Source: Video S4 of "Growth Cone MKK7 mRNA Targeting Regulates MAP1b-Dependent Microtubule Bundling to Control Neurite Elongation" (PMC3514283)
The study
The authors use N1E-115 mouse neuroblastoma cells, which grow neurites when differentiated by serum starvation and replated on laminin, and primary mouse hippocampal neurons. They study the kinase MKK7 (an activator of JNK) and its mRNA, and test by siRNA knockdown what MKK7 does during neurite outgrowth and to the cytoskeleton.

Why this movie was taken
It is the live part of a look at the actin cytoskeleton in knockdown cells. Differentiating N1E-115 cells carry Lifeact-GFP, a probe that labels F-actin. Left panel ("Control siRNA"): control siRNA; right panel ("Mkk7"): MKK7 siRNA. Epifluorescence time-lapse in inverted black and white contrast, so darker means more signal; cells differ in how much probe they express. The printed clock is in hours:minutes, from 00:00 to 19:00; 96 frames, so about 12 min apart if evenly spaced. Scale bar 25 µm. The methods do not describe the imaging of this probe separately.

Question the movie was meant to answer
How do F-actin organisation and dynamics, especially in growth cones, compare between control and MKK7-knockdown cells?

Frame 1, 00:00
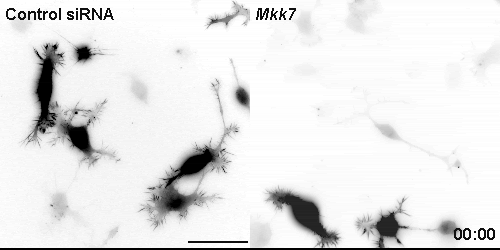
These differentiating neuroblastoma cells are turning a rounded body into a polarised, neurite-bearing one, and F-actin at the neurite tips drives much of the exploration. In growth cones generally, actin assembles at the leading edge into bundled filopodia and branched lamellipodial networks while myosin pulls it rearward; adhesion to laminin converts that flow into advance, and microtubules follow to consolidate the shaft. MKK7 activates JNK, whose known targets include microtubule regulators, so knockdown could alter actin directly or through the microtubules behind it.

At the start, cells in both conditions have already broken symmetry. Control cells concentrate Lifeact-GFP in spiky, fan-like growth cones at the ends of short, thick processes, and one has sent out a slender neurite with a small tip and side filopodia. A compact control cell trails thin, straight fibres, probably retraction fibres left by a shrinking cell. Among the MKK7-knockdown cells, a weak expresser carries two long, thin processes, one branched, while two strong expressers have short extensions with dense filopodia like the controls'. Knockdown has therefore not abolished filopodia or neurite initiation. Cell bodies are saturated by thickness and unbound probe, so only the thin edges report actin organisation, and darkness cannot be compared between cells.

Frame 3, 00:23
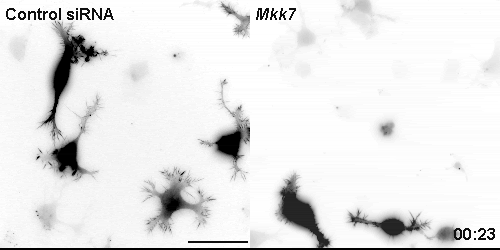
Control cells are still choosing among protrusions. One spindle-shaped cell withdraws its trailing end and moves its soma roughly 16 µm toward its slender neurite, whose tip barely advances, so the body is probably being pulled by adhesion ahead and myosin contraction behind. Its departure uncovers a flat neighbour with radial filopodia and holes between its lobes. Another control cell, below the tall one, replaces looped protrusions with one longer process. The compact cell is touched by strands from the tall cell's upper growth cone at 00:11, and by 00:23 dark, knobbly protrusions fill the gap between them. These may be the compact cell re-spreading, blebbing from damage, or the tall cell's front spreading onto it.

One strongly expressing MKK7-knockdown cell resolves several short extensions into two opposed, actin-rich neurites, so polarisation still works here. The weak expresser still has both long processes at 00:11, but by 00:23 is a small lobed body with a speck left at a former tip. Because the soma stayed put, the neurites must have retracted or broken. Apoptosis or detachment is likely, but one cell cannot link this to MKK7 loss.

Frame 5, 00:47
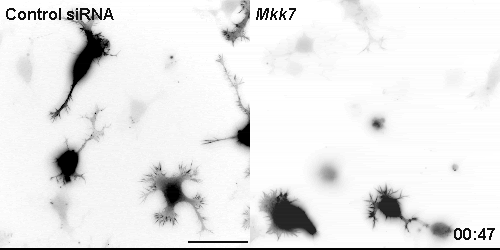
Protrusions in both conditions are still provisional. In the tall control cell, the forked growth cone collapses to a bare taper by 00:35, then fans out again on a new heading by 00:47, so the tip turned over its filopodia without losing the shaft, probably because microtubules support it. Related NG108-15 cells can also collapse a growth cone and then resume outgrowth (PMC3705140). The compact cell and its dark knobs merge into the tall cell's outline by 00:35, leaving a ruffled edge there, so the tall cell has probably adhered to, crawled over or engulfed its small neighbour; saturation hides any boundary. The slender neurite advances about 10 µm while its soma moves away from the opposite process, whose tip barely moves, so that process is stretched thin. The flat cell divides its continuous rim into separate actin-rich arms.

The bipolar MKK7-knockdown cell loses one neurite within 12 minutes, forms a broad ruffled edge there, then bristles with short spikes, so the two-neurite state I took as polarisation was transient. Its neighbour likewise spreads a wide front and shortens its opposite process to a stub. Actin assembly is vigorous; neurite stabilisation may be weaker, though controls also reverse. The lobed body has not re-spread, consistent with death.

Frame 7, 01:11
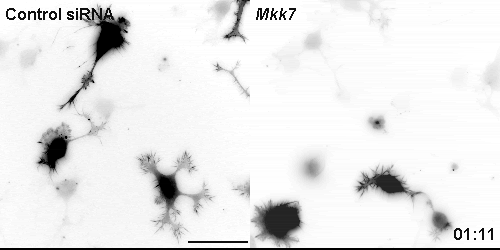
Control neurites are redistributing actin assembly along their shafts. The tall control cell opens a fan of F-actin just behind its tip by 00:59. By 01:11 that site has condensed to a thickening, and a separate ruffled patch sits about 10 µm nearer the soma. This may be an actin wave. In hippocampal neurons such waves travel outward at about 2 µm/min and draw the growth cone back as they near it (PMC5741660); a wave would cover over 20 µm between these frames, so its direction cannot be read. The tip is indeed pulled back about 5 µm, leaving fibres, but the soma is also moving away. A second compact cell, the one below that made a single longer process, spreads a broad lamella on its far side, and its slender branch now appears to touch the tall cell's neurite. The flat cell withdraws the webs between its arms, confining actin to separate growth cones.

One MKK7-knockdown cell absorbs its last process and becomes round with spikes all around, losing polarity. Its neighbour instead gathers spikes at one end and keeps a thin opposite process. A faint knockdown cell also shows a slender neurite, so elongation remains possible.

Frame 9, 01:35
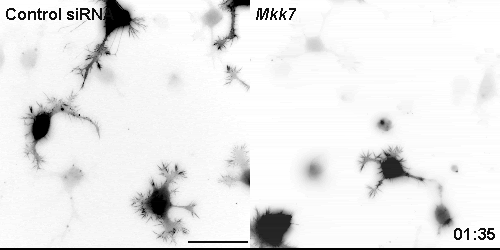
Control neurites are being built from recycled protrusions. The compact cell loses its broad lamella by 01:23, while F-actin spikes and webs appear along the base of its slender branch. By 01:35 that branch is thicker near the soma, its tip is a bare curved taper, and an opposing process has grown a small growth cone. Microtubules probably enter the thickened base, though Lifeact cannot show them. Contact with the tall cell is lost as that cell's tip withdraws about 10 µm toward its moving soma; F-actin spikes now line its shaft. The slender neurite's forked growth cone collapses by 01:23 and fans out again by 01:35. The flat cell trades an arm for a fan directly on its soma.

One MKK7-knockdown cell resolves its spiky front into separate short arms with growth cones, much as the flat control did, and keeps its opposite process. The round cell loses most visible spikes and becomes angular, so its all-around protrusion was transient. Growth-cone formation therefore still works after knockdown.

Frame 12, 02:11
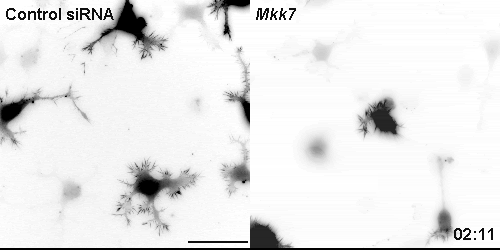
Somas in both conditions are now migrating, which remodels the neurites attached to them. The compact control cell moves about 14 µm away from its slender branch. The branch lengthens into a thin, forked shaft although its tip slips back, so most of this extension is probably towing. The thick base I credited to microtubule entry was transient. The tall control cell reassigns growth: its old neurite shrinks further, leaving fibres, while F-actin on the opposite flank spreads into a new growth cone by 02:11. The flat cell extends a broad process with a fanned tip but keeps competing arms.

The strongly expressing MKK7-knockdown cell travels about 20 µm, straight up to the lobed remnant of the weak expresser. By 01:59 its arms have merged into a spiky front against that remnant, and by 02:11 the remnant has shifted along with the cell, so it is being pushed, stuck to or engulfed; this fits a dead cell that no longer holds the substrate. The migrating cell's rear process is fully withdrawn by 02:11. Below it, a weaker knockdown cell that this process had touched roughly doubles its own slender process, so elongation persists; towing through the earlier contact might contribute.

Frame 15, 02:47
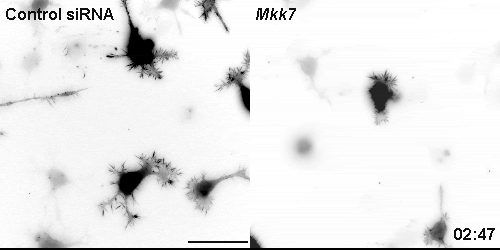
Cell migration is still making and breaking neurites. A control cell entering from the side moves its soma about 15 µm behind a broad lamella, which splits into two filopodial arms by 02:35 and gathers into a fan by 02:47, leaving a slender process drawn out behind it. The compact cell's soma leaves view while its branch loses its fork and straightens, as expected under tension, though side filopodia persist. The tall cell crawls about 12 µm, absorbs its old neurite and divides its new front into two growth cones. The flat cell merges neighbouring arms into one large fan.

The strong MKK7-knockdown expresser pulls its arms into a compact, spiky body by 02:35, then makes a broad fan and an opposed small growth cone by 02:47. The weaker cell's process holds through 02:35, then shortens roughly 10 µm in one interval, leaving specks at its former tip. That supports towing from an anchored contact that failed, probably by detachment or breakage. Controls also lose neurites, so this is not specific to MKK7.

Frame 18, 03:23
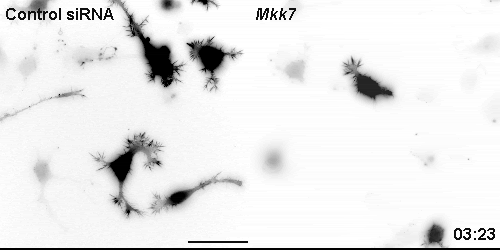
Control cells are turning broad fronts into separate neurites, then reusing those shafts for fresh actin assembly. The flat cell condenses its large fan into a curved arm by 02:59. The arm's tip tapers bare by 03:11 while F-actin fans out at its bend, and by 03:23 bend and tip both carry growth cones. Below, its two arms merge into one process that thins into a shaft with actin-rich side and end branches. A newly entering control cell is a compact, spiky body at 03:11 and has three growth cones 12 minutes later. The cell with the drawn-out process moves its soma another 11 µm ahead, narrowing its lamella to a small cone.

The strong MKK7-knockdown expresser also repolarises: its thin lower process is lost after 03:11, and its broad opposite front narrows to one necked growth cone. The weaker knockdown cell withdraws its process fully by 03:11 and regrows none, consistent with contraction after lost anchorage.

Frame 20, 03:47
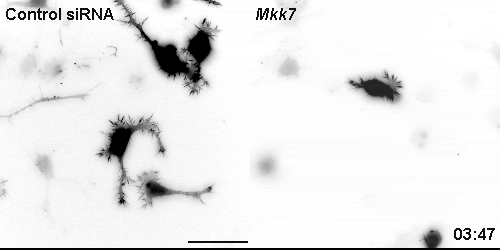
The control cells are migrating by building a broad actin front while reshaping what trails behind. The flat cell advances its soma about 8 µm toward its curved arm. Filopodia cover the arm's convex side, while its concave edge stays smooth, probably a taut, contractile edge where protrusion is suppressed. The cell with the drawn-out process first raises F-actin spikes along its shaft at 03:35, then spreads a wide fan as its soma moves about 10 µm. Its rear tip comes in about 13 µm but ends forked, so the process shortens without being lost. The newly entered cell drops its side growth cone. Its lower process meets the tall cell's front and overlaps it, so adhesion cannot be separated from crossing.

The strong MKK7-knockdown expresser reverses polarity. It absorbs its necked growth cone into a compact, spiky body by 03:35, then fans out at the opposite end. This repeats its 02:35 collapse, consistent with weak neurite stabilisation, though it is one cell. The weaker knockdown cell stays rounded.

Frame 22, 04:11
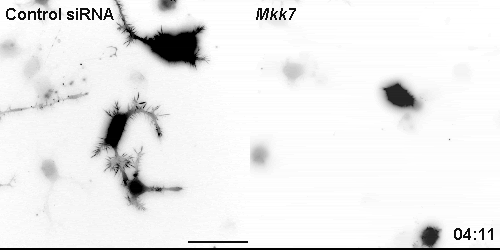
Control cells are now meeting one another, and contact coincides with rapid actin reorganisation. The tall and newly entered cells close the gap between their bodies by 03:59 and form one continuous outline by 04:11, probably by tight adhesion; saturation hides any boundary, so fusion cannot be excluded. The cell with the drawn-out process meets the flat cell's lower neurite, then loses its broad fan and contracts to a small, compact soma. Its rear process shortens another 12 µm or so to a blunt tip, while a spiky branch grows beside the contact. A rosette of F-actin opens on the flat cell's neurite just above, so contact may redirect assembly, though these shafts also fan out alone. The compact cell's branch straightens and thins, with few filopodia, suggesting tension or early retraction.

The strong MKK7-knockdown expresser absorbs both protrusions by 03:59 and becomes angular, shifting about 9 µm toward its former fan. This third collapse again suggests poor protrusion stability, still in one cell.

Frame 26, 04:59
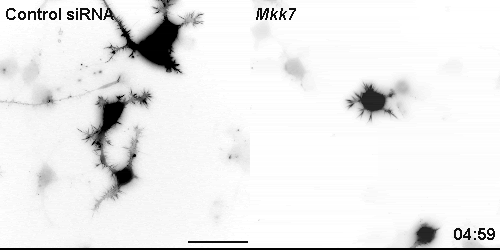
Control neurites are now both advancing and being replaced. The compact cell's slender branch extends about 13 µm, so my reading of early retraction was wrong. Its thin tip meets the flat cell by 04:35, then separates and passes alongside by 04:59, so the contact was transient. The flat cell absorbs its hooked arm tip and keeps a growth cone at the former bend. F-actin webs return to its lower neurite by 04:47, after that shaft was bare of them at 04:35. The small contacted cell loses its blunt rear process and fans out a new one on another side. The joined pair rounds up, then sprouts several growth cones from rounded ruffles, behaving as one unit.

The strong MKK7-knockdown expresser builds a fan by 04:23, necks it by 04:35, then replaces it with a ruffled crescent and finally spikes all around. The weaker knockdown cell, which has looked darker since it withdrew its process and rounded up, protrudes again after more than an hour: it grows a forked protrusion by 04:23–04:35 and shortens it within 36 minutes. Actin assembly looks intact; weak consolidation is now suggested in two cells, though controls also reverse.

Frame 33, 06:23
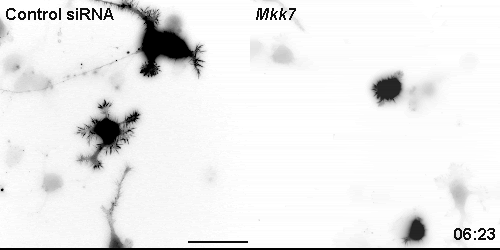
Control neurites are extended and remodelled as cells separate. The small contacted cell migrates about 29 µm behind a new actin-rich fan. Its link to the flat cell thins and parts between 05:23 and 05:35, and the flat cell's freed end keeps a growth cone. The migrating cell's rear process stays long and its tip fans out at 05:59–06:11, so towing does not stop actin assembly there. The compact cell's branch reaches the joined pair by 05:35, then becomes straight and thin, probably under tension from adhesion. By 06:23 the flat cell has shortened its lower neurite and sprouted filopodia all around, so such loss of polarity is not specific to knockdown.

The strong MKK7-knockdown expresser cycles through a crescent, a brief thin process and a nearly smooth oval without sustaining a neurite. Yet a faint knockdown cell shows a broad front with an opposite process, and another growth cone enters from outside the field. The consolidation defect, if real, is therefore incomplete.

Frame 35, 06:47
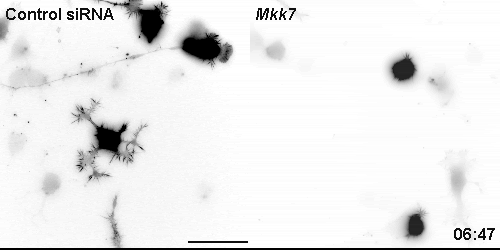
Control cells are separating by pulling apart, then rebuilding neurites. The joined pair splits into two bodies by 06:35 with only a faint bridge between them, so this was adhesion, not fusion. One cell moves about 8 µm toward its upper neurite as its opposite growth cone collapses to a bare taper. The other travels about 12 µm the opposite way behind a ruffled fan. The compact cell's slender branch now runs taut to that second cell's rear, so it probably passed across the first cell, and it may even be the second cell's own trailing process. The flat cell's filopodial rim opens into webs and loops by 06:35, then separate arms with growth cones, reversing its loss of polarity.

The strong MKK7-knockdown expresser polarises with a fan and tapered rear at 06:35, moves about 10 µm in all, and is nearly round again by 06:47. Its actin can drive movement, but again no neurite is consolidated. The faint knockdown cell keeps its front and opposite process.

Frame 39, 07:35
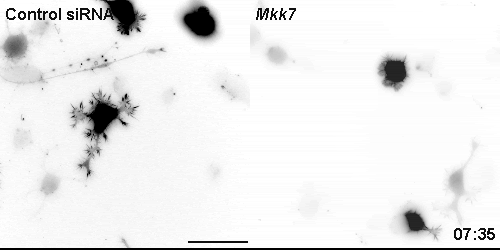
Control neurites are being stretched by moving somas, and some hold while others give way. The second separated cell draws the attached end of the slender branch about 11 µm outward by 06:59, and filopodia appear along the distal shaft by 07:11. By 07:35 the branch has released, recoiled about 12 µm from its 07:23 position and kept a small swollen tip, so it was under tension but adhered elsewhere. That favours a separate neurite over the cell's own trailing process, though breakage is possible. This cell loses its necked growth cone and becomes smooth and round by 07:35. The flat cell condenses two lower arms into one neurite and moves its soma about 9 µm away while the tip stays put, probably anchored; F-actin rosettes form along the shaft.

The strong MKK7-knockdown expresser sprouts a fan and forked branch by 07:23, then loses both within 12 minutes. However, the faint knockdown cell narrows its broad front into a slender neurite about 17 µm long, and the second strong expresser, the lower cell that lost its fork around 04:47, extends a necked growth cone. Consolidation therefore varies between knockdown cells.

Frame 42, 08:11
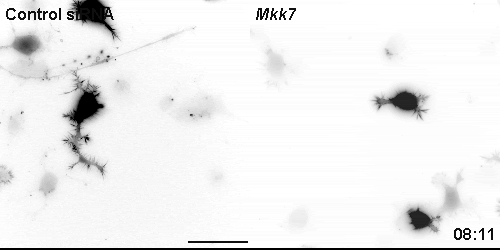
Control neurites are now growing at their own tips, and a cell keeps one process while discarding others. The slender branch, free of the soma that had been pulling it, fans out a growth cone by 07:47 and advances steadily, about 16 µm by 08:11, its tip narrowing to a taper. This favours clean release over breakage and shows it can elongate without visible towing, probably through microtubule extension behind the actin tip. The flat cell draws its side fan into a thin neurite by 07:47, then absorbs it to a stub while sending an arm toward the slender shaft. Its lower neurite survives, and its proximal rosette condenses into thicker shaft by 07:59.

The strong MKK7-knockdown expresser goes from nearly smooth to a ruffled crescent, then to opposed growth cones by 08:11. The faint knockdown cell loses its opposite process and shortens its slender neurite to roughly 10 µm, so the consolidation I credited to it did not last. Its stronger neighbour re-forms its growth cone as a branched fan, then shortens it again.

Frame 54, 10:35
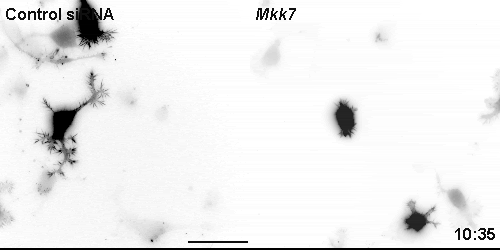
The flat control cell now holds a bipolar form for over two hours, the clearest neurite consolidation so far. Its lower neurite persists while filopodia and side branches turn over along it. The upper arm's growth cone reaches the slender neurite at about 09:23, then withdraws. By 10:35 the soma has moved away, and that arm is a taut shaft with a branched growth cone, probably anchored and partly towed. The slender neurite advances about 17 µm by 09:23, slips back, and still has a fanned tip at 09:59; one frame later it is about 37 µm shorter with a thick, dark end. At 3 µm/min or more, this looks like loss of adhesion and contraction outrunning microtubule support; so the unaided growth I stressed was not durable, even in control.

The strong MKK7-knockdown expresser alternates between nearly smooth rounding (08:23, 08:59) and spiky crescents, following a turning path of about 70 µm between 08:11 and 10:11, against about 20 µm for the flat control soma. Its actin sustains a motile front without a lasting neurite. The lower strong expresser hardly travels, keeps a necked process from 09:47 and has at least two by 10:35, and the faint cell beside it sends out a slender new process at 09:59–10:23, so the defect remains variable.

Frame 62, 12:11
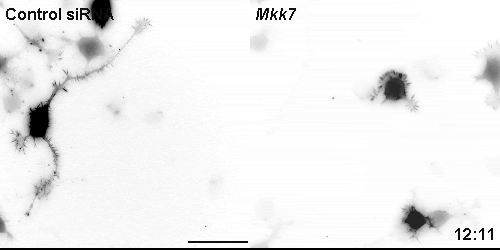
The flat control cell is converting a branched arm into a long neurite, now mainly by growth at its own tip. At 10:47–11:11 the arm forks into competing branches. By 11:35 one actin-rich tip dominates, and it advances about 5 µm per frame. The shaft grows from roughly 20 to 50 µm while the soma moves only about 10 µm away, so towing is a minor contribution. Short filopodia line the thinning shaft, probably stiffened by microtubules. The tip meets the upper cell's ruffled front at about 11:23 and passes it. The older slender neurite also reaches that front after regrowing, but shortens by at least 20 µm by 11:35, so contact does not dictate one outcome. The lower neurite persists while side processes turn over.

The strong MKK7-knockdown expresser cycles from a fan with an opposed growth cone to nearly smooth by 11:23, then to spikes and a crescent. The lower expresser absorbs the necked processes I credited to it. The faint cell settles against it and meanwhile extends a slender process on its free side, about 17 µm long at 11:59 and present from 11:23 onward. Actin assembly is preserved, and the strong expressers consolidate less than the flat control, but the faint cell shows that knockdown does not abolish a lasting process.

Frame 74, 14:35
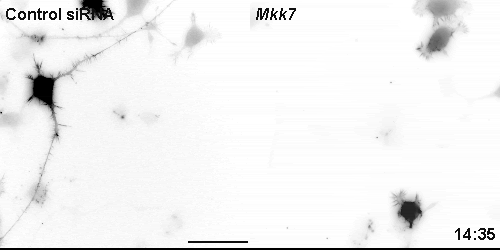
The flat control cell now sustains two long neurites, extending both while its soma moves about 13 µm toward the upper one. The upper neurite reaches the field's edge by 12:59, then bends; its growth cone turns back into view and from 13:35 meets a pale control cell moving in. By 14:35 the shaft runs straight out of view, probably under tension. The lower neurite lengthens from roughly 37 µm to about 60 µm and straightens, so soma towing adds tension, but its tip also advances about 14 µm. The soma loses its side growth cone by 12:35. F-actin fans out at the base of the upper neurite, most strongly at 12:35 and 13:47, and by 14:11 that base has thinned again without loss of the shaft, probably because microtubules hold it. The fainter upper control cell draws out a long, straight process as its soma moves about 25 µm from an apparently anchored end.

The strong MKK7-knockdown expresser ends about 25 µm away, alternating crescents with a brief necked growth cone and a nearly smooth teardrop, and closes on a fainter neighbour whose trailing process is lost by 14:11. The lower expresser keeps only short spikes. The faint cell beside it keeps its slender process, about 24 µm long at 13:23 as its soma moves away, until that shrinks after 13:35. Another faint process enters at the edge, so the defect remains incomplete.

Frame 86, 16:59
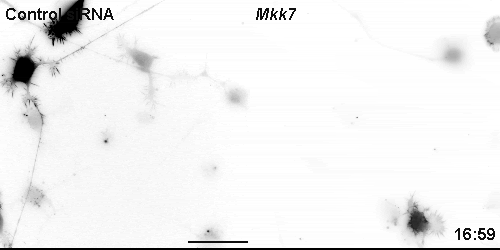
The flat control cell keeps both long neurites while its soma wanders, so shaft maintenance is now independent of soma position. A third process at 14:59 is gone by 15:23, the soma swings away and back, and a wide fan opens on its far side at 16:35. Filopodia line the lower shaft through 16:11. By 16:59 F-actin is concentrated in a rosette near the soma and the distal shaft is thin, probably held by microtubules. Above, a slender control neurite advances its branched growth cone roughly 30 µm, pausing near a rounded cell.

The newly entered faint MKK7-knockdown cell gives the strongest counterexample so far. Its process lengthens from about 33 to 55 µm by 16:35 and persists at 16:59, although the soma moves toward the tip, so this is tip growth, not towing. Residual MKK7 could explain it, and like the earlier lasting knockdown process it belongs to a weak expresser. The strong motile expresser turns from a fan to a smooth oval by 15:23, then reaches the edge. The lower one turns over spikes and broad fans (15:35, 16:59) without making a neurite.

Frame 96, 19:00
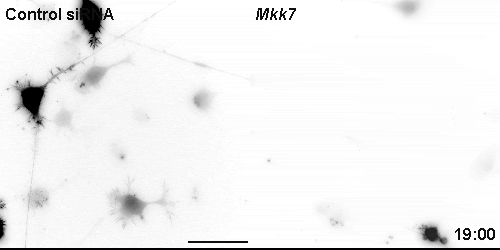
By the end, control cells still hold long neurites while actin turns over along them. The flat cell's bent lower shaft straightens by 17:35, its proximal rosette shrinks, and its soma moves about 13 µm toward that side; both neurites persist, and filopodia still line the upper base. Microtubules probably maintain them, though they are unlabelled. Above, the slender neurite passes the rounded cell, loses its branches and straightens as its tip advances at least 10 µm to the field's edge, consistent with consolidation under tension. A newly entered control cell makes a necked, branched growth cone.

The lower strong MKK7-knockdown expresser first flattens and spreads at 17:11–17:23, with filopodia around a thinned body, then pulls back from 17:35, loses its spikes to become a smooth ball by 18:11, and bulges a small knob. This may be another collapse, mitotic rounding or early death. The faint knockdown cell's process remains attached at 18:35 as its soma moves toward it, but its tip is out of view.

Overall, growth-cone actin assembles vigorously in both conditions. Strong knockdown expressers more often leave protrusions unconsolidated, suggesting a defect behind the actin front, perhaps in microtubules, but the few cells and counterexamples make this tentative.

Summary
Differentiating N1E-115 cells explore by assembling F-actin into filopodia and fans. A protrusion becomes a neurite only if its shaft outlasts that actin, in neurons generally through microtubule support, which is unlabelled here. For the first seven hours, control cells mostly compete among protrusions: broad fronts split into arms, growth cones collapse and re-form, and moving somas tow, stretch or release processes. The flat control cell is bipolar from about 08:11. It extends its upper neurite mainly by tip growth from 11:35, and keeps two long neurites to 19:00 while filopodia turn over along them. Controls also fail: a slender neurite loses about 37 µm in one interval (09:59–10:11).

In the knockdown panel, one strong expresser cycles for about 15 hours between fans, spikes, short growth cones and a nearly smooth body (all-round spikes at 04:59, opposed growth cones at 08:11), migrating without a lasting neurite. A second, lower one makes only short processes, spreads at 17:11 and rounds up by 18:11. Yet one faint knockdown cell keeps a slender process for over two hours (11:23–13:35), and another extends one to about 55 µm by 16:35.

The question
The movie answers this partly. F-actin organisation looks similar: both conditions make spiky filopodia, fans and necked growth cones (00:00, 02:11, 08:11), and both rebuild them within one or two 12-minute intervals. The difference is persistence. Control growth cones more often end up on long, thin shafts (10:35–19:00), whereas the strong knockdown expressers repeatedly absorb theirs (03:35, 04:59, 07:35, 11:23). That suggests weaker consolidation behind an intact actin front. The study's companion movies fit this: in phase contrast, control cells end with long neurites and most knockdown cells with short ones, and the tubulin movie is captioned as showing that microtubules fail to bundle in an extending knockdown neurite. In mouse brain, losing MKK7 lowers phosphorylation of the microtubule-binding proteins MAP1B and DCX (PMC3307000). Few cells, control failures and the long knockdown processes (00:00, 11:23–13:35, 16:35) keep this tentative. The lasting knockdown processes belong to weak expressers, which may also have taken up less siRNA; strong probe expression alone does not block neurites, since the flat control cell is bright. Retrograde flow and filopodial lifetimes cannot be resolved.

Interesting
1. Control shafts reopen into F-actin fans or rosettes, then thin again without being lost (01:11, 07:35, 12:35–14:11). These may be actin waves or sites of new branching. I am confident they occur, but not of their direction: waves in hippocampal neurons move at about 2 µm/min (PMC5741660), too fast for 12-minute frames. Imaging every few seconds with a microtubule-tip marker such as EB3 would test this.

2. A stretched control neurite recoils about 12 µm on release (07:35), then grows about 16 µm by 08:11. Tension may not be needed for elongation, although the growth was not durable. I am moderately sure; breakage is less likely. Laser release or calibrated pulling, with and without myosin inhibition, would test it.

3. A knockdown cell crawls about 70 µm along a turning path (08:11–10:11) behind an actin crescent, while the flat control soma covers about 20 µm. MKK7 loss might favour migration over neurite anchorage, but the lower knockdown expresser hardly travels and a small control cell moves about 28 µm in 84 minutes, so confidence is low. Tracking somas and neurites in many cells, with siRNA-resistant MKK7 rescue and JNK inhibition, would test it.

